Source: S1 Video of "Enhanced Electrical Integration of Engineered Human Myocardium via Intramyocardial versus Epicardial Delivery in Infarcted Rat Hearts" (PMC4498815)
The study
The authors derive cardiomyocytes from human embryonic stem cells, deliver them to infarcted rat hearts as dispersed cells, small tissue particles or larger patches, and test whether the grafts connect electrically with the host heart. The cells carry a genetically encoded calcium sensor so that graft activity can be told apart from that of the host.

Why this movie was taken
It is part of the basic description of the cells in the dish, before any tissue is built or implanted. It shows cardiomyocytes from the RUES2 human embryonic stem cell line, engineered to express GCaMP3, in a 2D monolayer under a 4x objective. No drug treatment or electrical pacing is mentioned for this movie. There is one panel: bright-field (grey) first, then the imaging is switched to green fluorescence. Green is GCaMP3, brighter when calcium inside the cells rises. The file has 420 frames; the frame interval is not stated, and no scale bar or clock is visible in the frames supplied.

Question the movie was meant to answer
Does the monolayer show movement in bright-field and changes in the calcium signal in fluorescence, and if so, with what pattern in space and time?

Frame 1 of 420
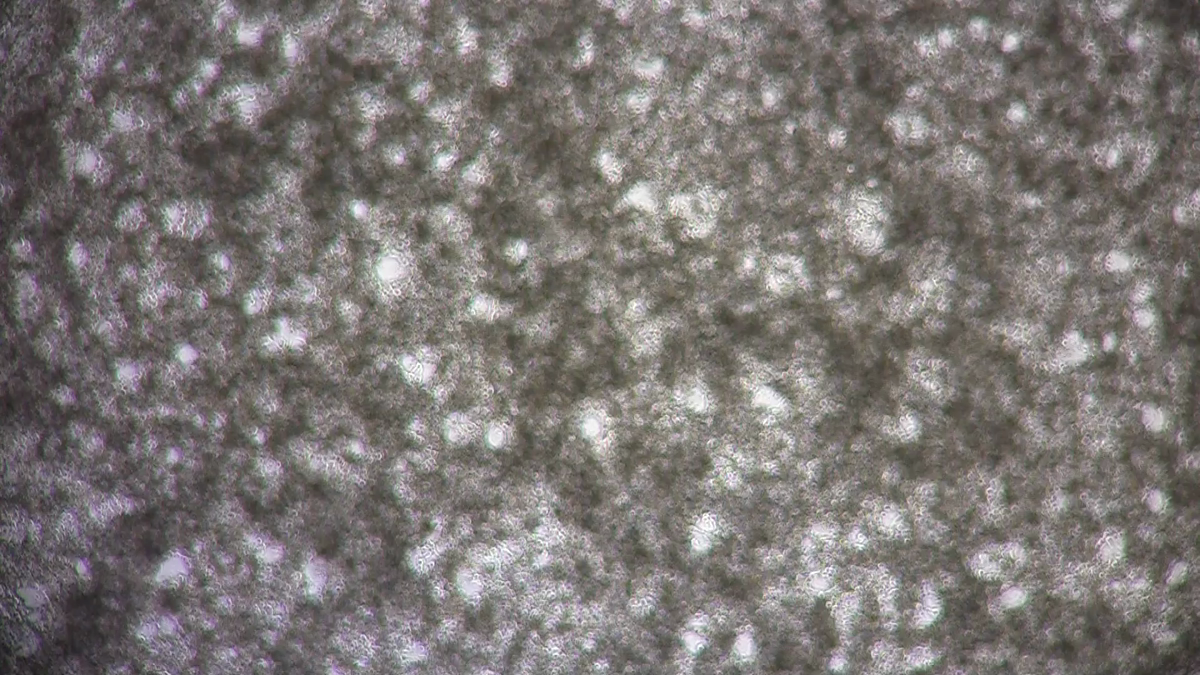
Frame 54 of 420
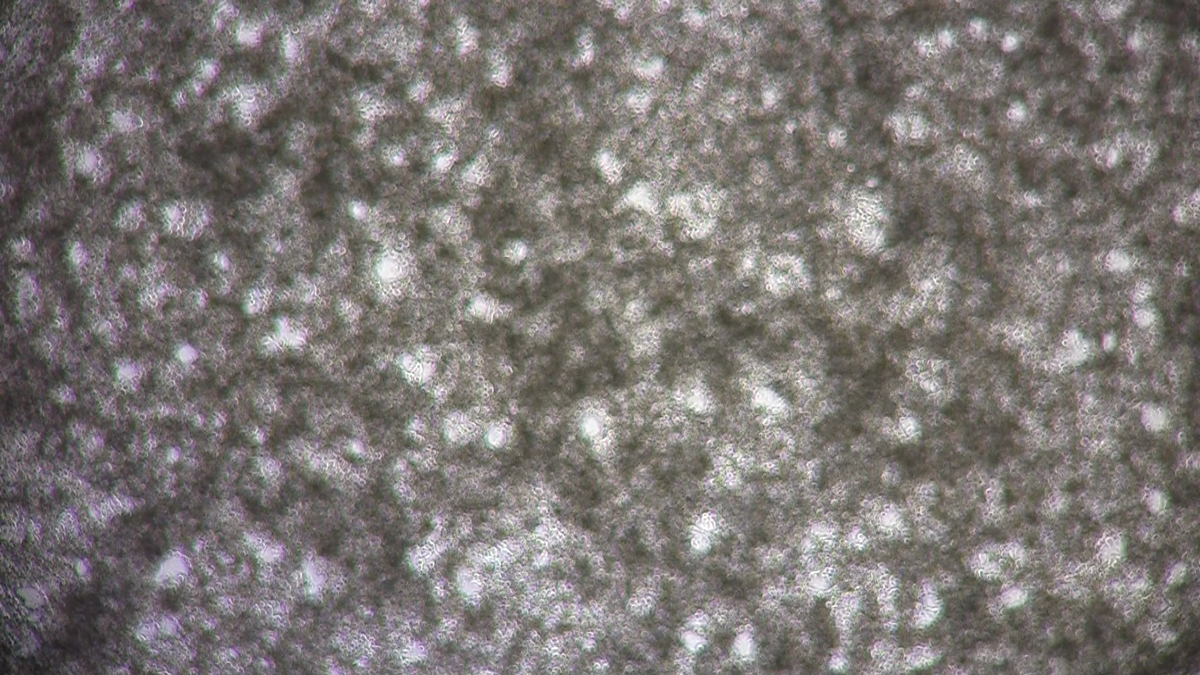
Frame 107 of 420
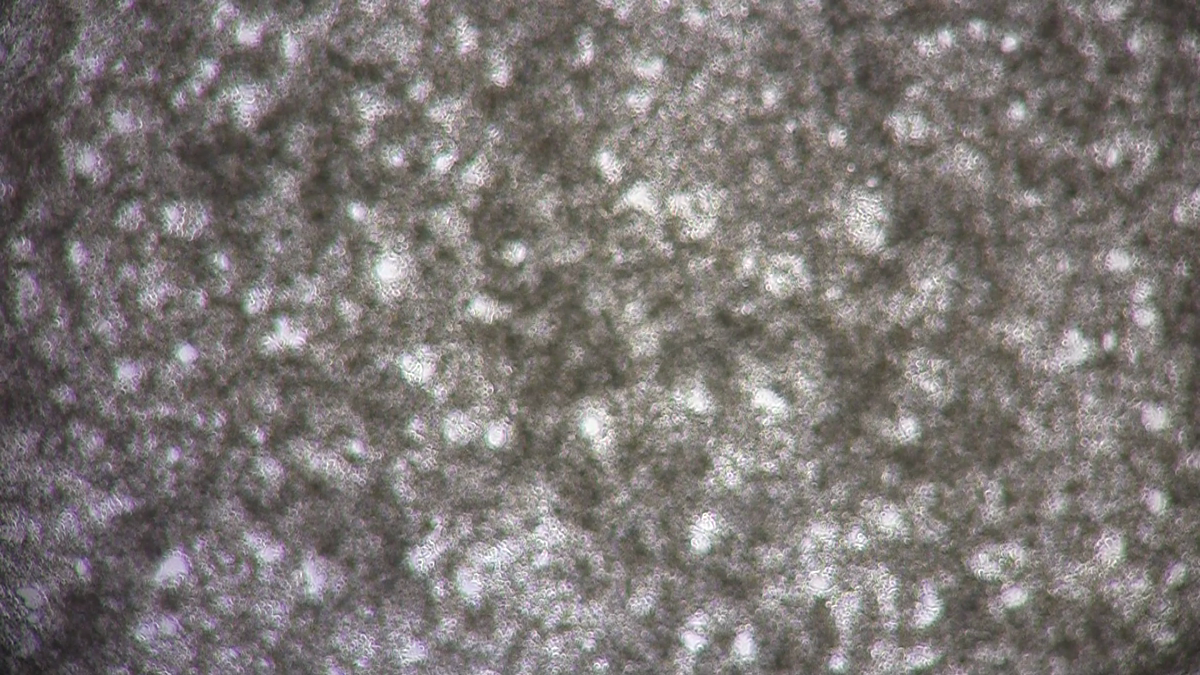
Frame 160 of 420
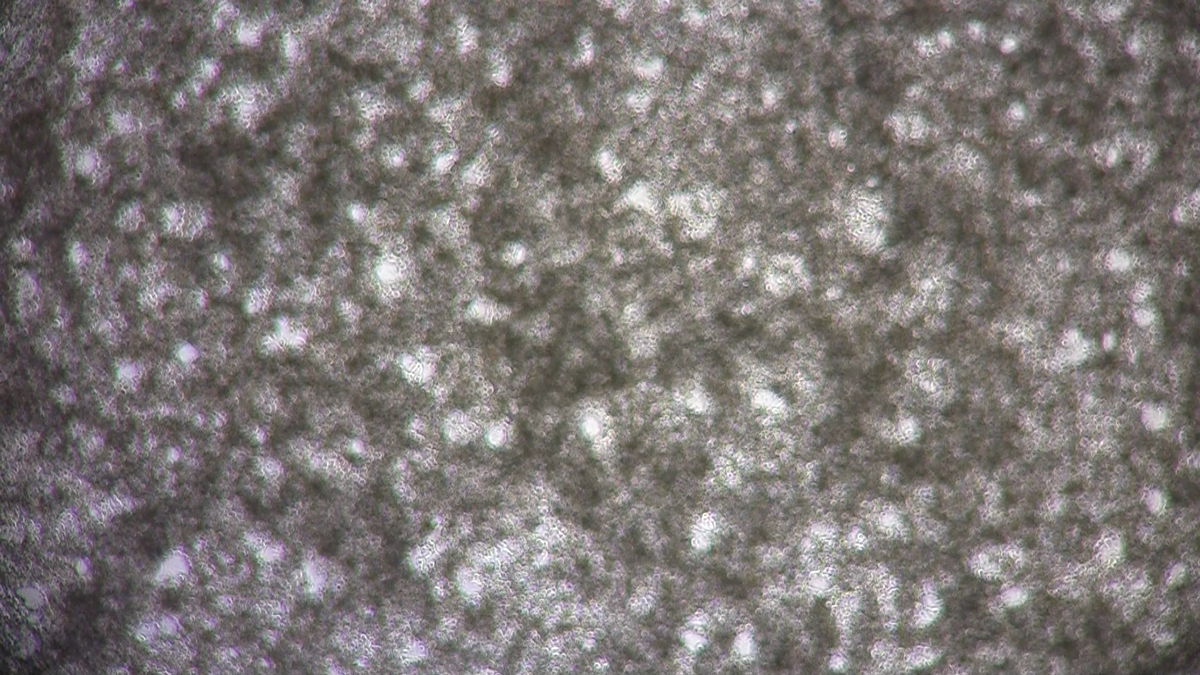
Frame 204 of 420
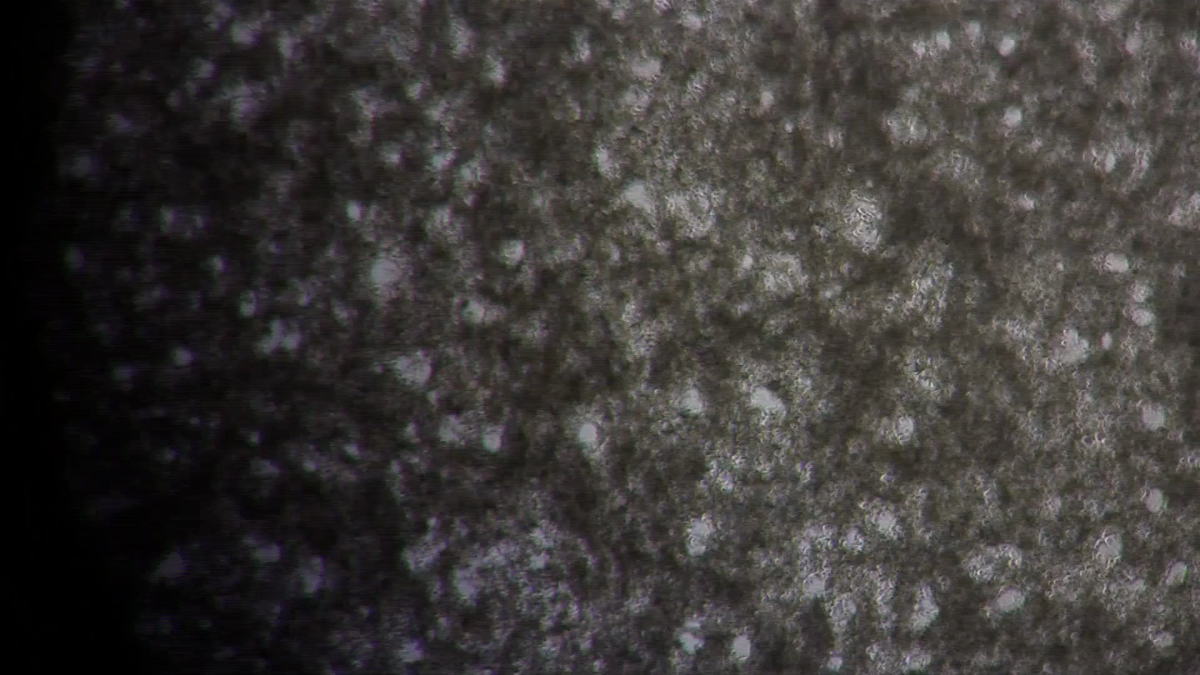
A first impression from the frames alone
One unchanging route and rhythm, compatible with an anchored re-entrant wave as well as a pacemaker. Seen: every wave travels from lower left to upper right, and the period is 27.3 frames in bright-field and 27.4 in fluorescence, with no visible pause, reversal or competing origin. Known: a fixed focus and an anchored rotor both send regular, nearly straight fronts to distant tissue. Inference: far from a one-armed rotor, one wave spacing is emitted per rotation, so the short spacing would allow a circuit small enough to fit in an ordinary dish. A rotor would mean the 'spontaneous beating' is a trapped arrhythmia. The movie does not show which source drives it.

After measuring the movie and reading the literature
Steady slow heartbeat waves from an unseen source
In one movie of human heart cells in a dish, all 12 beats that could be timed came at an almost fixed interval and the waves kept one direction, but the movie cannot show whether an ordinary pacemaker or a circling wave outside the view drives them; a pacemaker is the more likely guess.

What cannot be settled comes first. Deciding between pacemaker and re-entry needs a whole-dish map, a premature stimulus or a sister monolayer, plus the true frame rate. None is available, and the one source test possible here, front curvature, does not discriminate.

The pattern itself is real in this one movie. All 12 beats that could be timed (6 bright-field, 6 fluorescence; 10 intervals) fall 27.2-27.6 frames apart, varying 0.3-0.4%. Direction holds at 66-71 degrees above rightward in 7 of 7 bright-field and 6 of 6 fluorescence windows. The light switch and gain ramp hide about frames 198-260, so continuity there is inferred.

Waves are 455-497 pixels apart. Borrowing the scale of the S2 wells, that is 1.3-1.4 mm; at an assumed 30 frames per second the wave moves at about 1.6 mm/s. The S3 patch conducts roughly 14 times faster per frame, though its speed is poorly sampled. Published hESC monolayers conduct at 35-120 mm/s. The slowness is striking only if scale and frame rate hold.

A point source and either spiral fit equally well, and a free curved surface fits better than any of them. Synthetic sources placed far away are not recovered. The first reader's point that both sources look alike from afar therefore stands, but its curvature check cannot work on this field.

Indirect evidence is mixed. For a pacemaker: at 30 frames per second the rate is 1.09 Hz, like the paper's unstimulated 2D cultures (about 1 Hz) and about half their maximum capture rate; hESC atrial sheets beat at 78 bpm from one site, whereas rotors in them cycle every 312 ms. Against: S1 beats 2.7-3.7 times more often per frame than its sister tissues; its interval spread of 2.9-3.6 ms is far below the 17.2 ms of hESC clusters, although successive differences agree; transients as long as those of the sister tissues would nearly fill the period; and one published criterion would label such regular fronts re-entry.

The paper reports a propagating contraction wave, but in the passages read no period, direction, speed or source. Spontaneous re-entry in slowly conducting cardiac culture is already published, also in human rings. What remains new is only this unproved case. My judgement is pacemaker about 70%, re-entry about 25%. The most useful next step is to check the original recording's frame rate and image a whole dish.

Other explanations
1) Anchored re-entrant wave outside the view, about 25%. FOR: the three points above; PMC6004038 counts re-entry when over four very regular consecutive fronts share direction and frequency, which S1 meets. AGAINST: rate equals the paper's ordinary unstimulated rate and is about half its maximum capture rate if 30 frames/s; no core in view. Not excluded; a faster true frame rate would favour it. 2) External pacing, about 2%: gives regularity; none is mentioned for S1. 3) Oscillators with a fixed phase gradient, about 2%: not separately tested; constant lag and smooth phase make it unlikely. 4) Camera or compression artefact, about 1%: contraction and calcium share period, direction and spacing under different light, and 27.4 is not the 15- or 30-frame compression rhythm. Front shape: point-source and both spiral fits tie at coherence 0.9745 in bright-field, 0.9206 in fluorescence, with the origin at about 6,800 px and 20,000 px; a free quadratic surface fits better (0.983, 0.926), so local speed differences bend the fronts as much as source geometry would. Synthetic sources at 700 px are recovered at 605-623, at 6,000-15,000 px at 2,350-5,100.

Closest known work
Nearest: PMC6004038 (opened passages): HL1-6 mouse atrial line re-enters spontaneously on a small scale because conduction is slow (41 mm/s), cores 0.8-3.1 mm, 2.7 Hz, and uses regular identical fronts as the sign of re-entry. Left as new here: human embryonic cells, about 25-fold slower waves (if scale and frame rate hold), rate about 1 Hz, source unseen. PMC5509676 (opened passages): hESC atrial sheets, 78 bpm from one site, 5.4 cm/s, induced rotors at 312 ms; source seen by whole-sheet mapping. PMC4452796 (opened passages): neonatal rat monolayers re-enter spontaneously; above 3 Hz assigned to re-entry. PMC7070090 (opened passages): spontaneous re-entrant waves in hiPSC-cardiomyocyte rings. PMC5339708 (opened passages): hESC-cardiomyocyte monolayers, 35-120 mm/s, off-array pacemakers predicted from front curvature. PMC7210299 (opened passages): re-entry and transfer age. PMC6773847 (opened passages): hESC cluster beat variability. Kadota et al. seen only as a cited reference.

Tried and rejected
Front curvature to project the source: focus and spiral tie, far distances not recoverable. Interval variability: overall spread points away from a typical pacemaker cluster, successive differences agree with one; too few intervals to decide. Transient width against period: half-width S1 12 of 27 frames, S2 15.6, S3 14.5; width at 25%: S1 about 17, S2 23, S3 19-20. Transients as long as in the sister tissues would leave only 4-8 frames of rest, which leans towards a fast-driven state; S1's own leave about 10. Calcium is not refractoriness, so inconclusive. First S2 beat timing was noise-dominated and discarded. First fit script returned nothing. Could not run: whole-dish map, premature stimulus, second monolayer, frame-rate check.

